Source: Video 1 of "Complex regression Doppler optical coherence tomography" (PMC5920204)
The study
The authors built a high-speed optical coherence tomography (OCT) system with a 1.68-MHz swept laser and test a new way of computing Doppler phase shifts, in a flow phantom and in live quail embryos cultured in Petri dishes.

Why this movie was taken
It is an in vivo example from imaging the tubular heart of a quail embryo at day 2 (about 48 h) of development. No label or dye is used. Left panel: structural OCT cross-section, brighter where more light is backscattered. Right panel: Doppler image in false colour, showing motion along the beam; no colour bar is printed, but green is probably near zero, with colours to either side for opposite directions, and random speckle where signal is weak. Depth runs downward. Each B-scan took 9.52 ms (about 100 per second) and spanned 1 mm laterally; playback speed, clock and scale bar are not given.

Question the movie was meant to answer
Where and when is motion detected in the heart region, and how do structure and Doppler signal change over time?

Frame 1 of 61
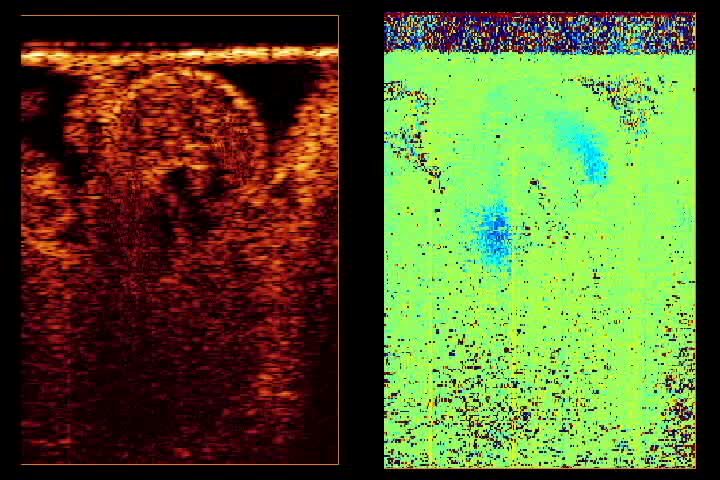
At about 48 h, the quail heart is a looping muscular tube that pumps before it has valves or chambers. From other work on avian embryos, a thin contractile myocardium surrounds acellular cardiac jelly, and an endocardium lines the lumen. Contraction starts near the inflow end and sweeps toward the outflow; the squeezed jelly helps the lumen close and limits backflow. Here contrast comes from backscatter by cell layers and blood cells, while fluid-filled spaces stay dark. Doppler tests when wall and blood move along the beam; flow across the beam is missed.

The section cuts a rounded profile just beneath a bright surface layer, probably the vitelline membrane. Its bright rim is probably the myocardial wall, flanked by dark fluid spaces; the pockets beneath it could be cardiac jelly or other fluid.

At this moment the heart region is largely still along the beam, but two places move with the same Doppler sign: a curved band inside one flank and a deeper patch toward the opposite side. Both coincide with finer, streaked speckle, which suggests moving blood cells, although wall motion could contribute to the band. The surrounding tissue reads near zero, so this is local motion rather than whole-embryo movement. One frame cannot fix the cardiac phase.

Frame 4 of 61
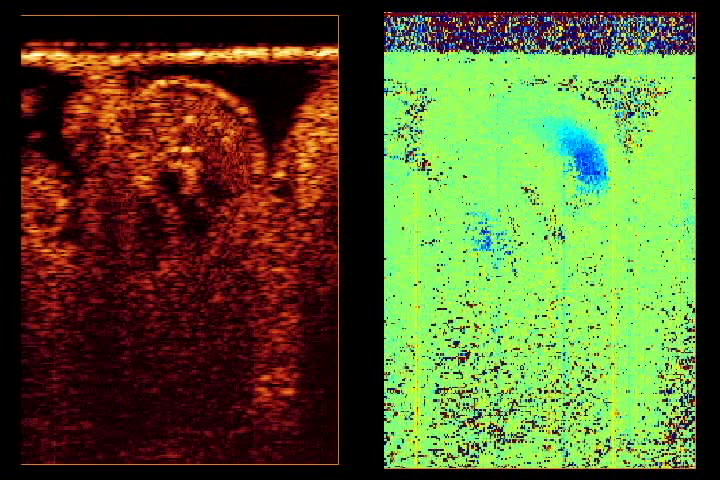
Blood is speeding up along one flank of the heart tube while the deeper stream dies down, so the two sites are out of step. The flank band widens and its Doppler shift grows steadily. The deeper patch shifts most strongly partway through the interval, then shrinks and breaks up. The finely streaked speckle spreads with the flank band, just inside a rim that shows almost no shift, so the band is now more convincingly moving blood in the lumen than wall.

Meanwhile the upper wall sinks slightly away from the overlying membrane and the profile flattens, with a faint shift of the same sign near it. This fits early squeezing of the segment, with blood handed from one part of the loop to the next, but the tube rolling through the section could look similar. Flow direction along the tube remains unknown. The deep patch's decline probably reflects slowing, though turning flow or weaker backscatter could contribute.

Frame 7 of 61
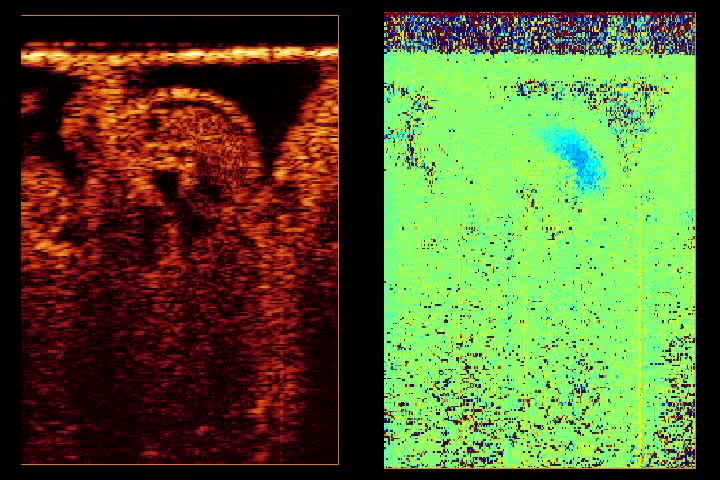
Blood in the flank stream keeps moving strongly and then begins to slow, while the deeper stream stops giving a detectable shift. The flank band holds a strong Doppler shift for most of the interval and weakens only at the end, with its sign unchanged. The fine speckle stays and now reaches under the crest of the arch, where the shift is weak or absent. Blood there is probably still moving, but across the beam, while on the flank it runs more nearly along it.

The upper wall keeps sinking from the membrane, and a thin dark layer now separates it from the speckled blood. This layer is probably cardiac jelly between myocardium and endocardium, which further supports a lumen origin for the band. The wall itself shows little shift, so it is moving much more slowly than the blood. The lumen does not clearly narrow, so my earlier reading of early squeezing is less secure; the loop being drawn down or rolling through the section fits as well.

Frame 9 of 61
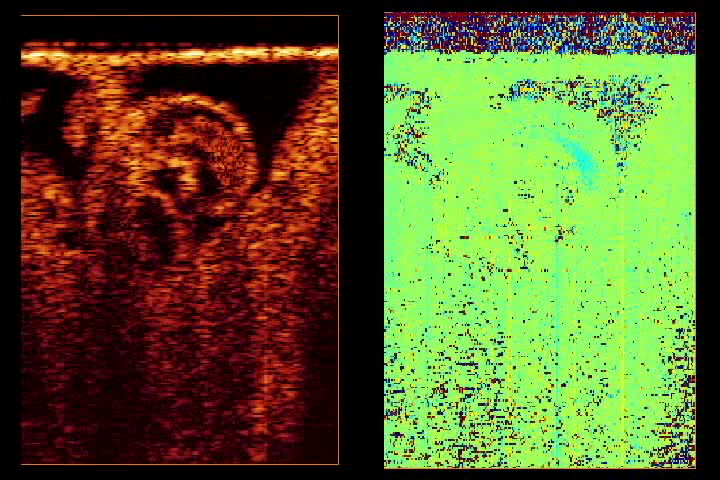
Blood in the flank stream is slowing sharply while its channel narrows, so this segment is probably now squeezing toward closure. The Doppler shift fades in step from strong to weak, keeps its sign, and shrinks to a thin crescent. The streaked speckle of moving blood shrinks too, from a broad area under the arch to a narrow band along the flank.

Dark space grows on both sides of that band: the layer beneath the crest thickens, and a pocket on its deep side becomes better defined. In other avian hearts, contracting myocardium displaces cardiac jelly inward, pushing the endocardium together. The same process would explain a shrinking lumen between thickening jelly layers here, and makes squeezing more likely than I judged in the last note. The outer wall sinks only slightly more and becomes rounder, with little Doppler shift.

The loop sliding through the section could still contribute, and weak residual shift does not exclude flow across the beam.

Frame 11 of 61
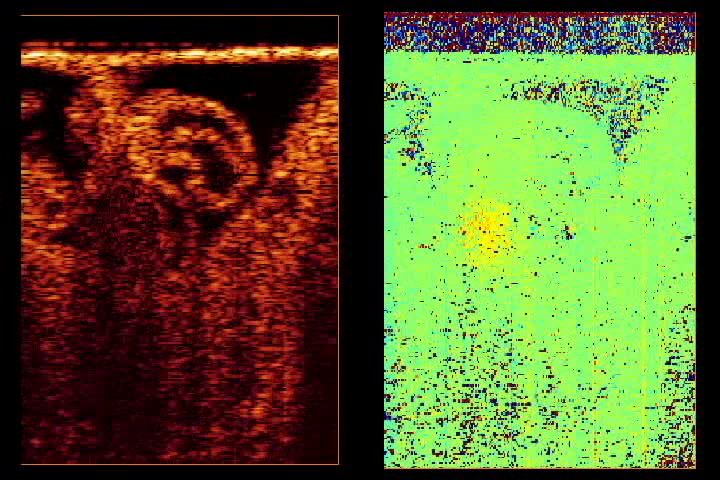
The flank segment of the heart tube has squeezed nearly shut, while blood begins to move in a deeper compartment on the opposite side. The flank Doppler shift fades to almost nothing as the streaked blood speckle shrinks to a trace along the wall. Inside a thicker, rounder wall, dark pockets widen on both sides of a thin bright band. This band is probably endocardium pressed together by displaced cardiac jelly, which strengthens the squeezing explanation: in chick hearts, the closed endocardial tube is a flat band flanked by thick jelly [PMC6463132]. The dark-centred bright core below it was already present when the tube was full, so it is not simply the closed lumen.

In the deeper compartment, a rounded patch of opposite Doppler sign appears faintly, then strengthens. It coincides with a broadening area of fine, dim speckle, and the dark pocket beside it shrinks, so this compartment is probably widening with blood. The gradual rise from near zero argues against phase wrapping of a faster flow.

The deeper compartment could be an inflow region refilling or a downstream one receiving ejected blood. Backflow is also possible, and Doppler sign alone cannot separate these.

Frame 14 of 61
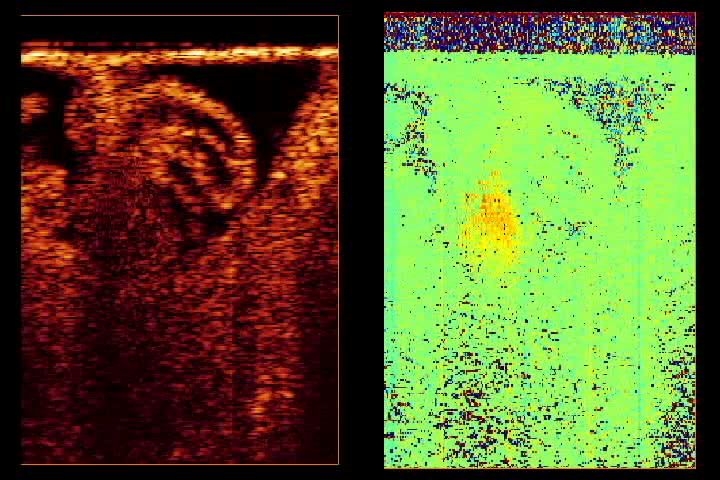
Blood in the deeper compartment speeds up to its peak and spreads toward the heart tube, while the flank segment stays squeezed nearly shut. The Doppler patch rises from weak to moderate, is strongest in the frame before last, and then eases slightly as a tapering tip extends toward the arch. Fine speckle spreads with it, reaching the base of the bright core. The thin band between the dark crescents, probably apposed endocardium between two layers of cardiac jelly, becomes clearer and shows no clear flow.

The outer wall now rises toward the membrane and its arch broadens, with a faint shift of the same sign as the deep stream. The earlier sinking wall carried the opposite sign, so this stream is probably moving toward the surface, and the earlier flank stream moved deeper. This makes supply from a deeper part of the loop toward the tube more likely than simple receipt of blood ejected from the flank, although backflow remains possible. The rising wall could reflect early relaxation, but the lumen has not clearly reopened, so lifting or rolling of the loop fits equally well.

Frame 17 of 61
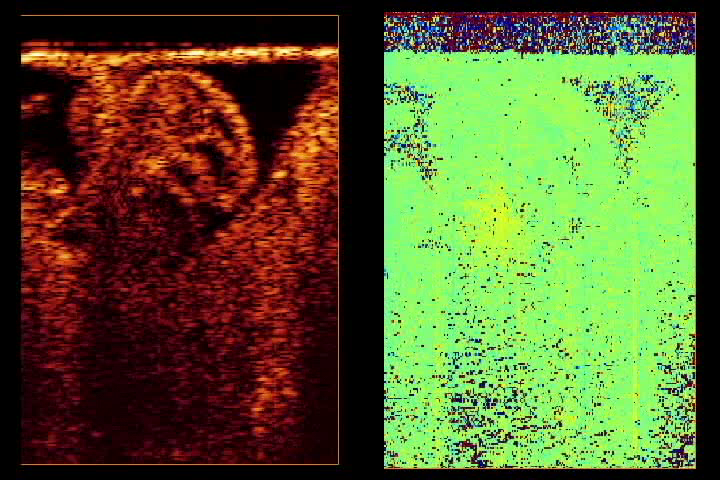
The upper part of the heart-tube segment is probably relaxing and refilling, while the deeper stream that seemed to supply it runs down. The space under the arch fills with coarse, bright speckle as the wall there becomes thinner and rounder and rises almost to the membrane. The dark layer beneath the crest narrows. Cardiac jelly spreading back into a thin layer as blood reopens the lumen would explain this. The new material shows almost no Doppler shift, so it is probably slow-moving blood, or blood crossing the beam.

In the deeper compartment, the Doppler patch weakens steadily without changing sign, and its fine streaks shrink with it. The blood there is therefore probably slowing as filling ends. This makes early relaxation likelier than in the last note, and backflow less so.

The reopening is incomplete: dark pockets still surround the bright core low on the flank. A fuller part of the loop rolling into the section could look similar.

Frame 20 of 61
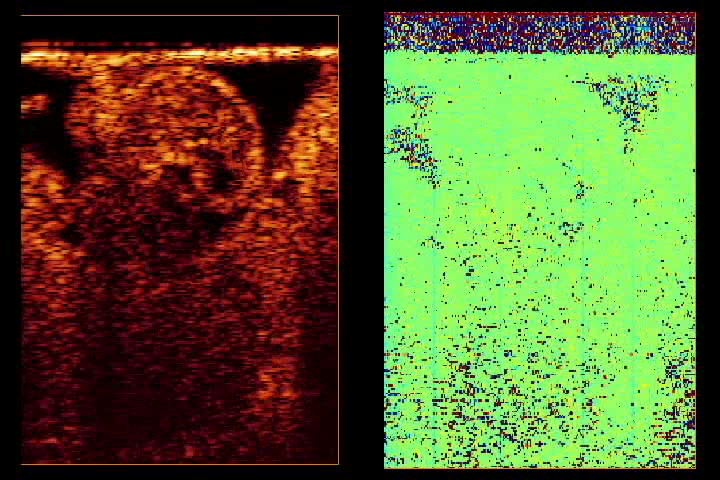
The heart-tube segment has nearly finished refilling, and its blood is now almost at rest along the beam. Bright, coarse speckle spreads from the crest down the flank, and the wall there bulges outward, narrowing the fluid gap beside it. The dark crescent inside the flank shrinks to a small pocket low down. Blood is probably pushing the endocardium back toward the myocardium as the cardiac jelly thins and redistributes. This supports relaxation and filling, although the loop rolling through the section could contribute.

In the deeper compartment, the Doppler shift fades to near zero and the fine streaks give way to coarser speckle. Together these suggest that the supplying stream has really slowed, rather than merely turned across the beam.

Late in the interval, finer streaked speckle appears inside the flank, with a faint shift of the earlier flank-stream sign that does not persist. Blood may be starting to creep down the flank, but the signal is too weak to call renewed flow. The dark pockets beneath the core remain, so filling is still uneven.

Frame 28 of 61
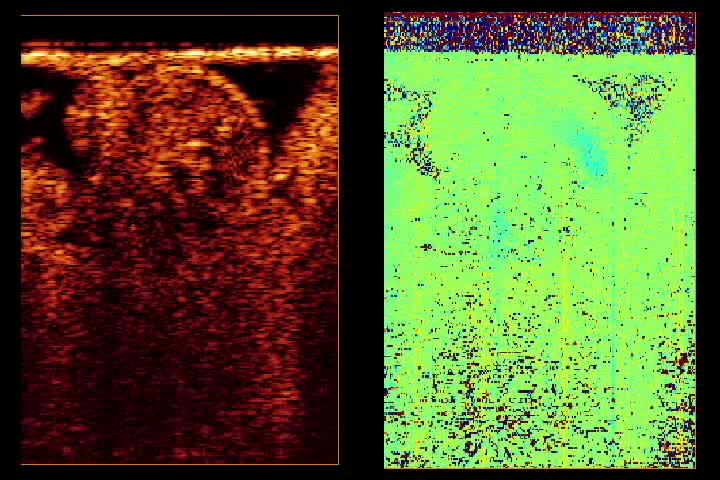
The heart tube pauses, full of blood, and then probably begins its next beat. For most of the interval the lumen stays rounded and packed with coarse speckle. The flank blood shows only a weak Doppler shift that returns to zero, while the low flank pocket partly fills with speckle. That shift has the opposite sign to the flow that follows, so blood may settle slightly backward or the wall may finish expanding.

Late on, blood begins to move inside the flank, where fine streaks return with a strengthening shift. A fainter patch of the same sign appears in the deeper compartment. The paired pattern of the first frame is starting to form again, still much weaker than it was there, so nearly one full cycle has probably passed.

The wall beside the crest has not yet sunk and the segment remains full. Flow therefore starts slightly before visible local squeezing, as expected if contraction elsewhere in the loop drives it, though the section cannot show that site. The dark-centred bright core is still present with the tube full, so it may be a lasting fold or cushion of endocardium and jelly, or the inner curve of the loop.

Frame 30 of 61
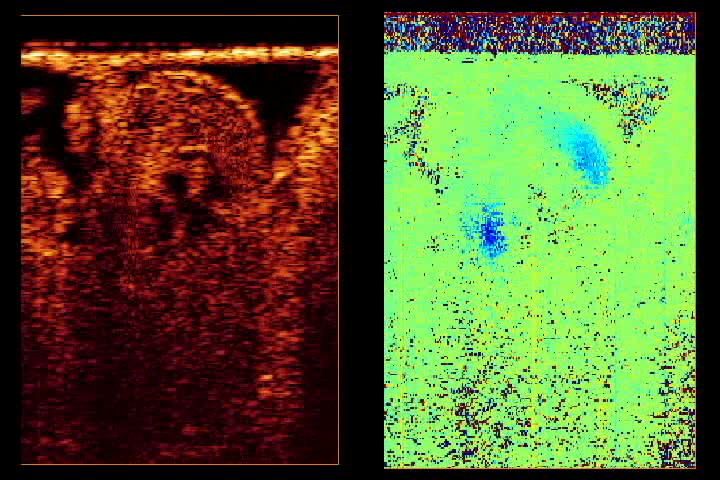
Blood is accelerating at both sites, and the deep stream is gaining speed faster than the flank stream, so the heart tube repeats the order of the previous beat. The deep Doppler patch jumps from barely detectable to strong, then tightens around a faster core, while the flank band widens and strengthens more gradually. Fine streaks spread in both places, which supports moving blood. The repeat makes a regular pumping cycle much more likely than chance movement of the embryo.

The crest begins to draw away from the membrane only a frame or two after flow began, and the dark pockets beneath the core become clearer. Cardiac jelly may be starting to shift as the wall tenses. The lumen is still wide and full, so contraction elsewhere in the loop probably started this flow, but local tension may already add to it. A bright strand between dark spaces also becomes visible beneath the core, beside the deep stream.

The deep stream has the sign of the sinking wall, so it probably runs deeper, away from the arch, opposite to its direction during refilling. Either blood briefly flows back out of the full tube before it is shut off, or different parts of the loop pass through the section.

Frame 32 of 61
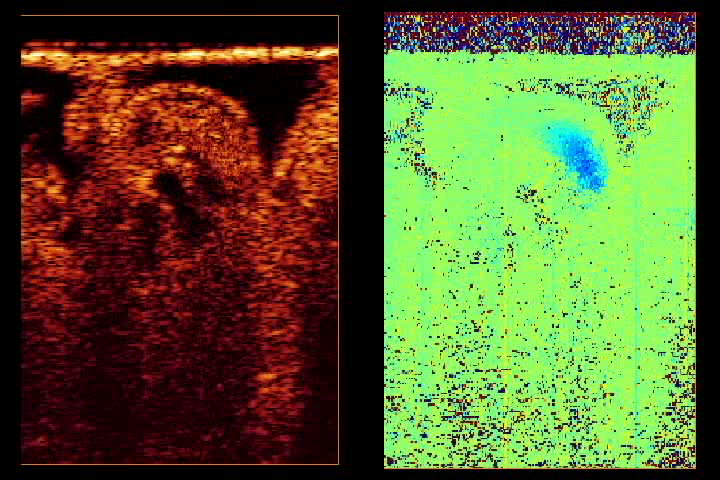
The heart tube is probably closing off its deep limb while blood continues to leave through the flank, so flow becomes one-sided. The deep Doppler patch collapses from its peak to scattered traces and then to near zero, and its fine streaks vanish with it. The flank band meanwhile strengthens and broadens, keeping its sign, and levels off near its peak.

The deep stream is again a brief pulse, and it ends sooner than in the first beat: about two frames after its peak rather than four. Because the same site carried opposite flow during refilling, this pulse may be a short backflow toward the inflow, cut off as the endocardium meets across cardiac jelly. Brief retrograde flow within each beat is also known from valveless mouse hearts [PMC7403774], but closure is not resolved here, and a moving loop could produce the same change.

The crest sinks further from the membrane, the fluid gap beside the flank widens, and the dark pockets under the core join into an oblique cleft. The segment is probably starting to tense and shift jelly, although its lumen stays open, so contraction elsewhere may still drive much of the flank flow.

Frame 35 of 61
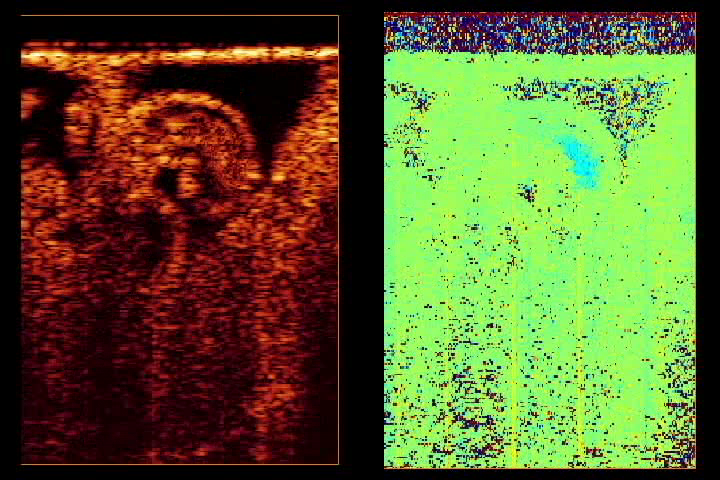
The flank segment is now squeezing down and its outflow is running down, as at the same point in the previous beat. The Doppler shift eases from its peak, then falls faster and shrinks to a thin patch without changing sign. One scan is shown twice at the start of this interval, so the decline is quicker than the frame count suggests. The streaked blood speckle retreats from the crest into a narrower curved band along the flank.

As the crest sinks further, a dark crescent opens between the wall and this blood, and dark space also borders the band's inner side. Contracting myocardium is probably displacing cardiac jelly inward around the closing lumen; that this recurs with the fall in flow favours squeezing over a chance shift of the section.

Below the core, the bright strand sharpens between dark spaces. It was already visible beside the deep stream when that stream peaked, so it is not simply a lumen that closed afterward. It may be the deep limb's own wall or a fold or cushion, with jelly on one side; its role in shutting off the deep stream is unproven.

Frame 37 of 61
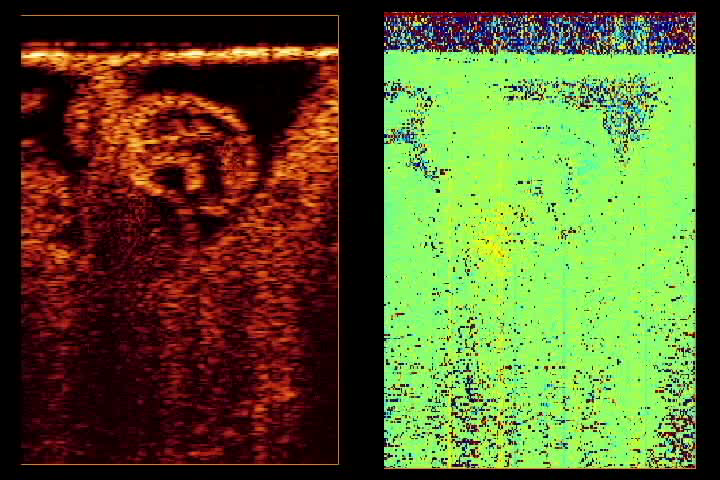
The flank segment finishes squeezing as the deep compartment begins to refill, so the heart tube passes from emptying to filling with almost no pause. The flank Doppler shift first narrows, then drops to a trace, while its streaked blood speckle shrinks to a thin strip against the wall. Dark spaces widen on the strip's inner side, around the bright core and under the crest, as expected if contracting myocardium has pushed cardiac jelly inward around a nearly closed lumen.

In the deep compartment, a small rounded spot of fine speckle appears first, then spreads up to the base of the core as a patch of opposite Doppler sign emerges. The bright strand there is mostly lost as this blood arrives. Blood distending the limb may have pushed it aside, though a wall or fold leaving the section would look the same.

The same handover occurred about 27 frames earlier, one of them a repeated scan, which strengthens the case for a regular beat. Whether this deep flow is supply from the inflow side or backflow is still unsettled.

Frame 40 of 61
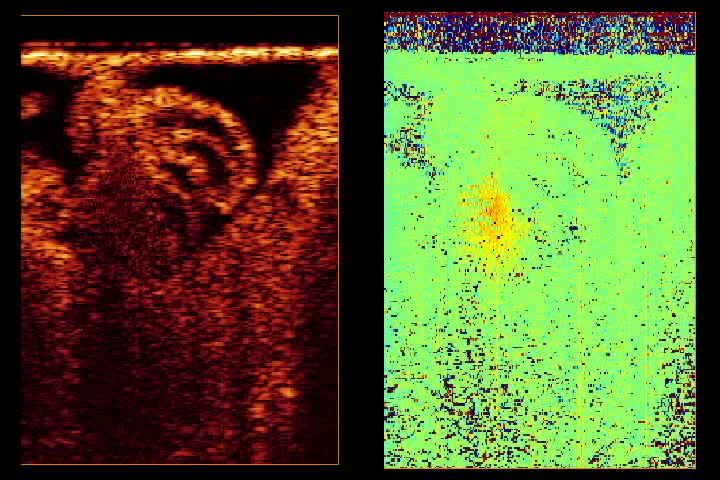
The deep compartment is filling faster while the flank segment stays closed, so blood is probably gathering beside the tube before it reopens. The deep Doppler patch strengthens, keeps its sign and gains a faster core. Its fine, dim speckle widens and climbs alongside the arch, suggesting that blood distends this limb.

In the flank, the last streaked blood speckle and Doppler shift disappear early. Nested layers then sharpen: outer wall, dark crescent, thin bright band, second dark crescent and core. As in the first beat, the band is probably apposed endocardium between two jelly layers. This is the closed form seen in chick heart tubes, where a flat endocardial band lies between half-moons of thickened jelly [PMC6463132].

The crest rises slightly and the pocket beneath the core narrows to an oblique slit, perhaps as the filling limb displaces the segment. The sequence matches the previous beat, with deep flow building before the lumen reopens. That fits inflow supply, but backflow against a closed segment is not excluded.

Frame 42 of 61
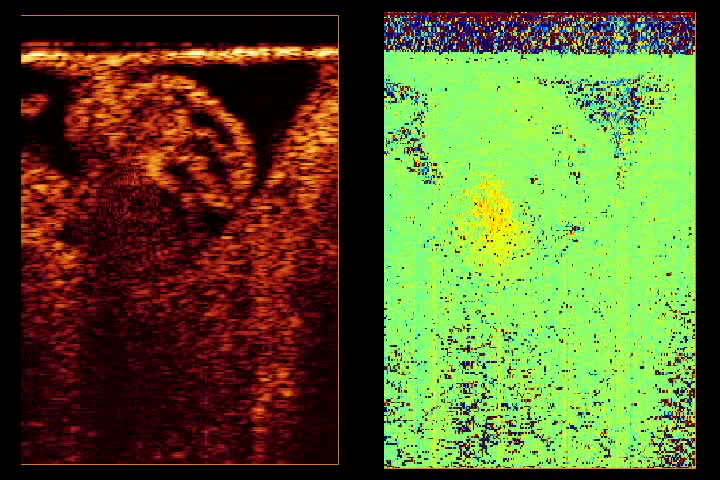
The heart-tube segment is probably relaxing and reopening as the deep stream passes its peak. Coarse speckle, probably blood, first broadens the bright band near the deep limb, then fills the space under the crest and spreads toward the flank. The crest rises almost to the membrane and the arch widens. The outer dark crescent shrinks to a pocket along the flank, as expected if returning blood presses the endocardium outward and cardiac jelly thins. Filling from within the band supports it as the closed lumen, although blood and endocardium are hard to separate here.

The deep stream loses its fastest core and its Doppler shift eases, but its sign and fine speckle persist. Blood is probably still arriving while slowing. Opening from the deep side fits supply from the inflow, as in the previous beat, and makes backflow less likely. The new speckle shows almost no Doppler shift, so this blood moves slowly or across the beam; a fuller part of the loop rolling into the section could also contribute.

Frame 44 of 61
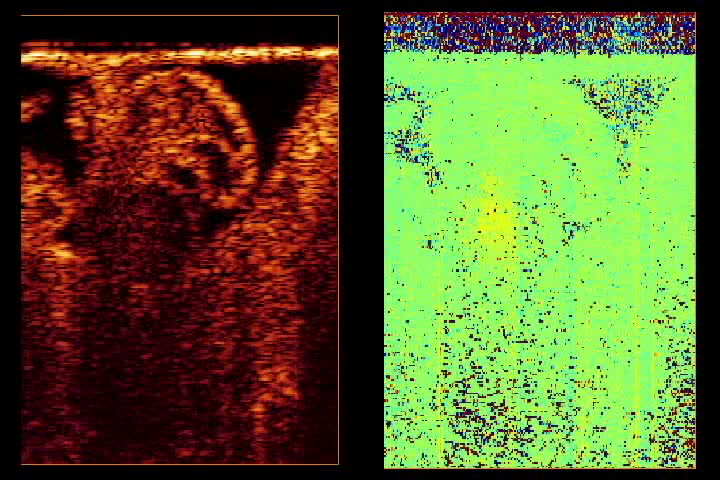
The reopened heart-tube segment keeps filling while the deep stream that probably feeds it runs down. Coarse speckle, probably blood, now occupies most of the space under the crest and pushes down the flank. The dark crescent there narrows to a slit above and a larger pocket below. Blood is probably pressing the endocardium outward, so the cardiac jelly thins first near the crest and later low on the flank. The crest edges closer to the membrane, and the wall shows almost no Doppler shift.

The deep Doppler patch weakens and shrinks steadily without changing sign. As it fades, fine speckle extends from the deep compartment toward the arch, and the bright edge of the core beside it breaks up. This suggests an open blood path between the two spaces, which favours supply from the inflow over backflow, although a rolling loop could also bring them together.

The dark pocket within the core shrinks but persists, so filling remains incomplete, as at this stage of the previous beat.

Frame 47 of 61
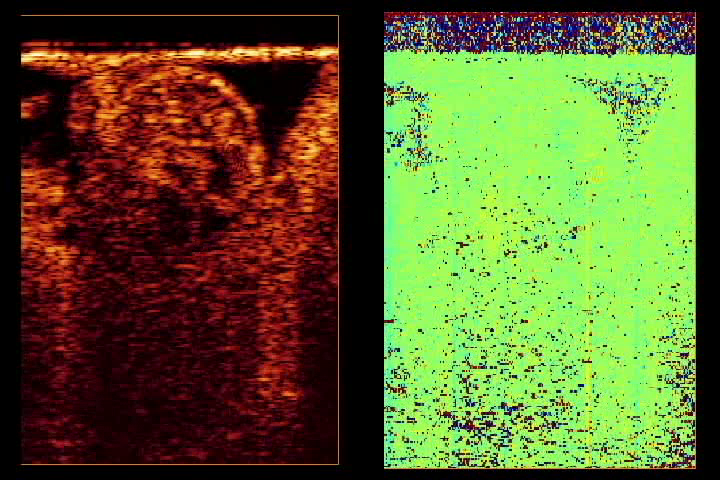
The heart-tube segment is completing its refill, and blood reaches the low flank as the supplying deep stream comes almost to rest. The deep Doppler patch fades to faint traces, and its fine streaks give way to coarser speckle, which again suggests slowing rather than turning across the beam.

Blood first spreads down the flank, with a faint shift of the flank-stream sign as the upper slit closes. A thin bright edge, perhaps endocardium, then lies between this blood and the remaining dark pocket. Finely streaked speckle next enters the low flank, the wall bulges outward and the neighbouring gap narrows. Blood is probably displacing cardiac jelly there.

The streaked area shows only a small, weak shift of the opposite sign, so blood may be turning, recoiling slightly or crossing the beam. The previous beat had a similar brief, weak flank shift about 26 frames earlier, so this is more likely late filling than the start of ejection. Small dark pockets remain, and loop rotation could contribute.

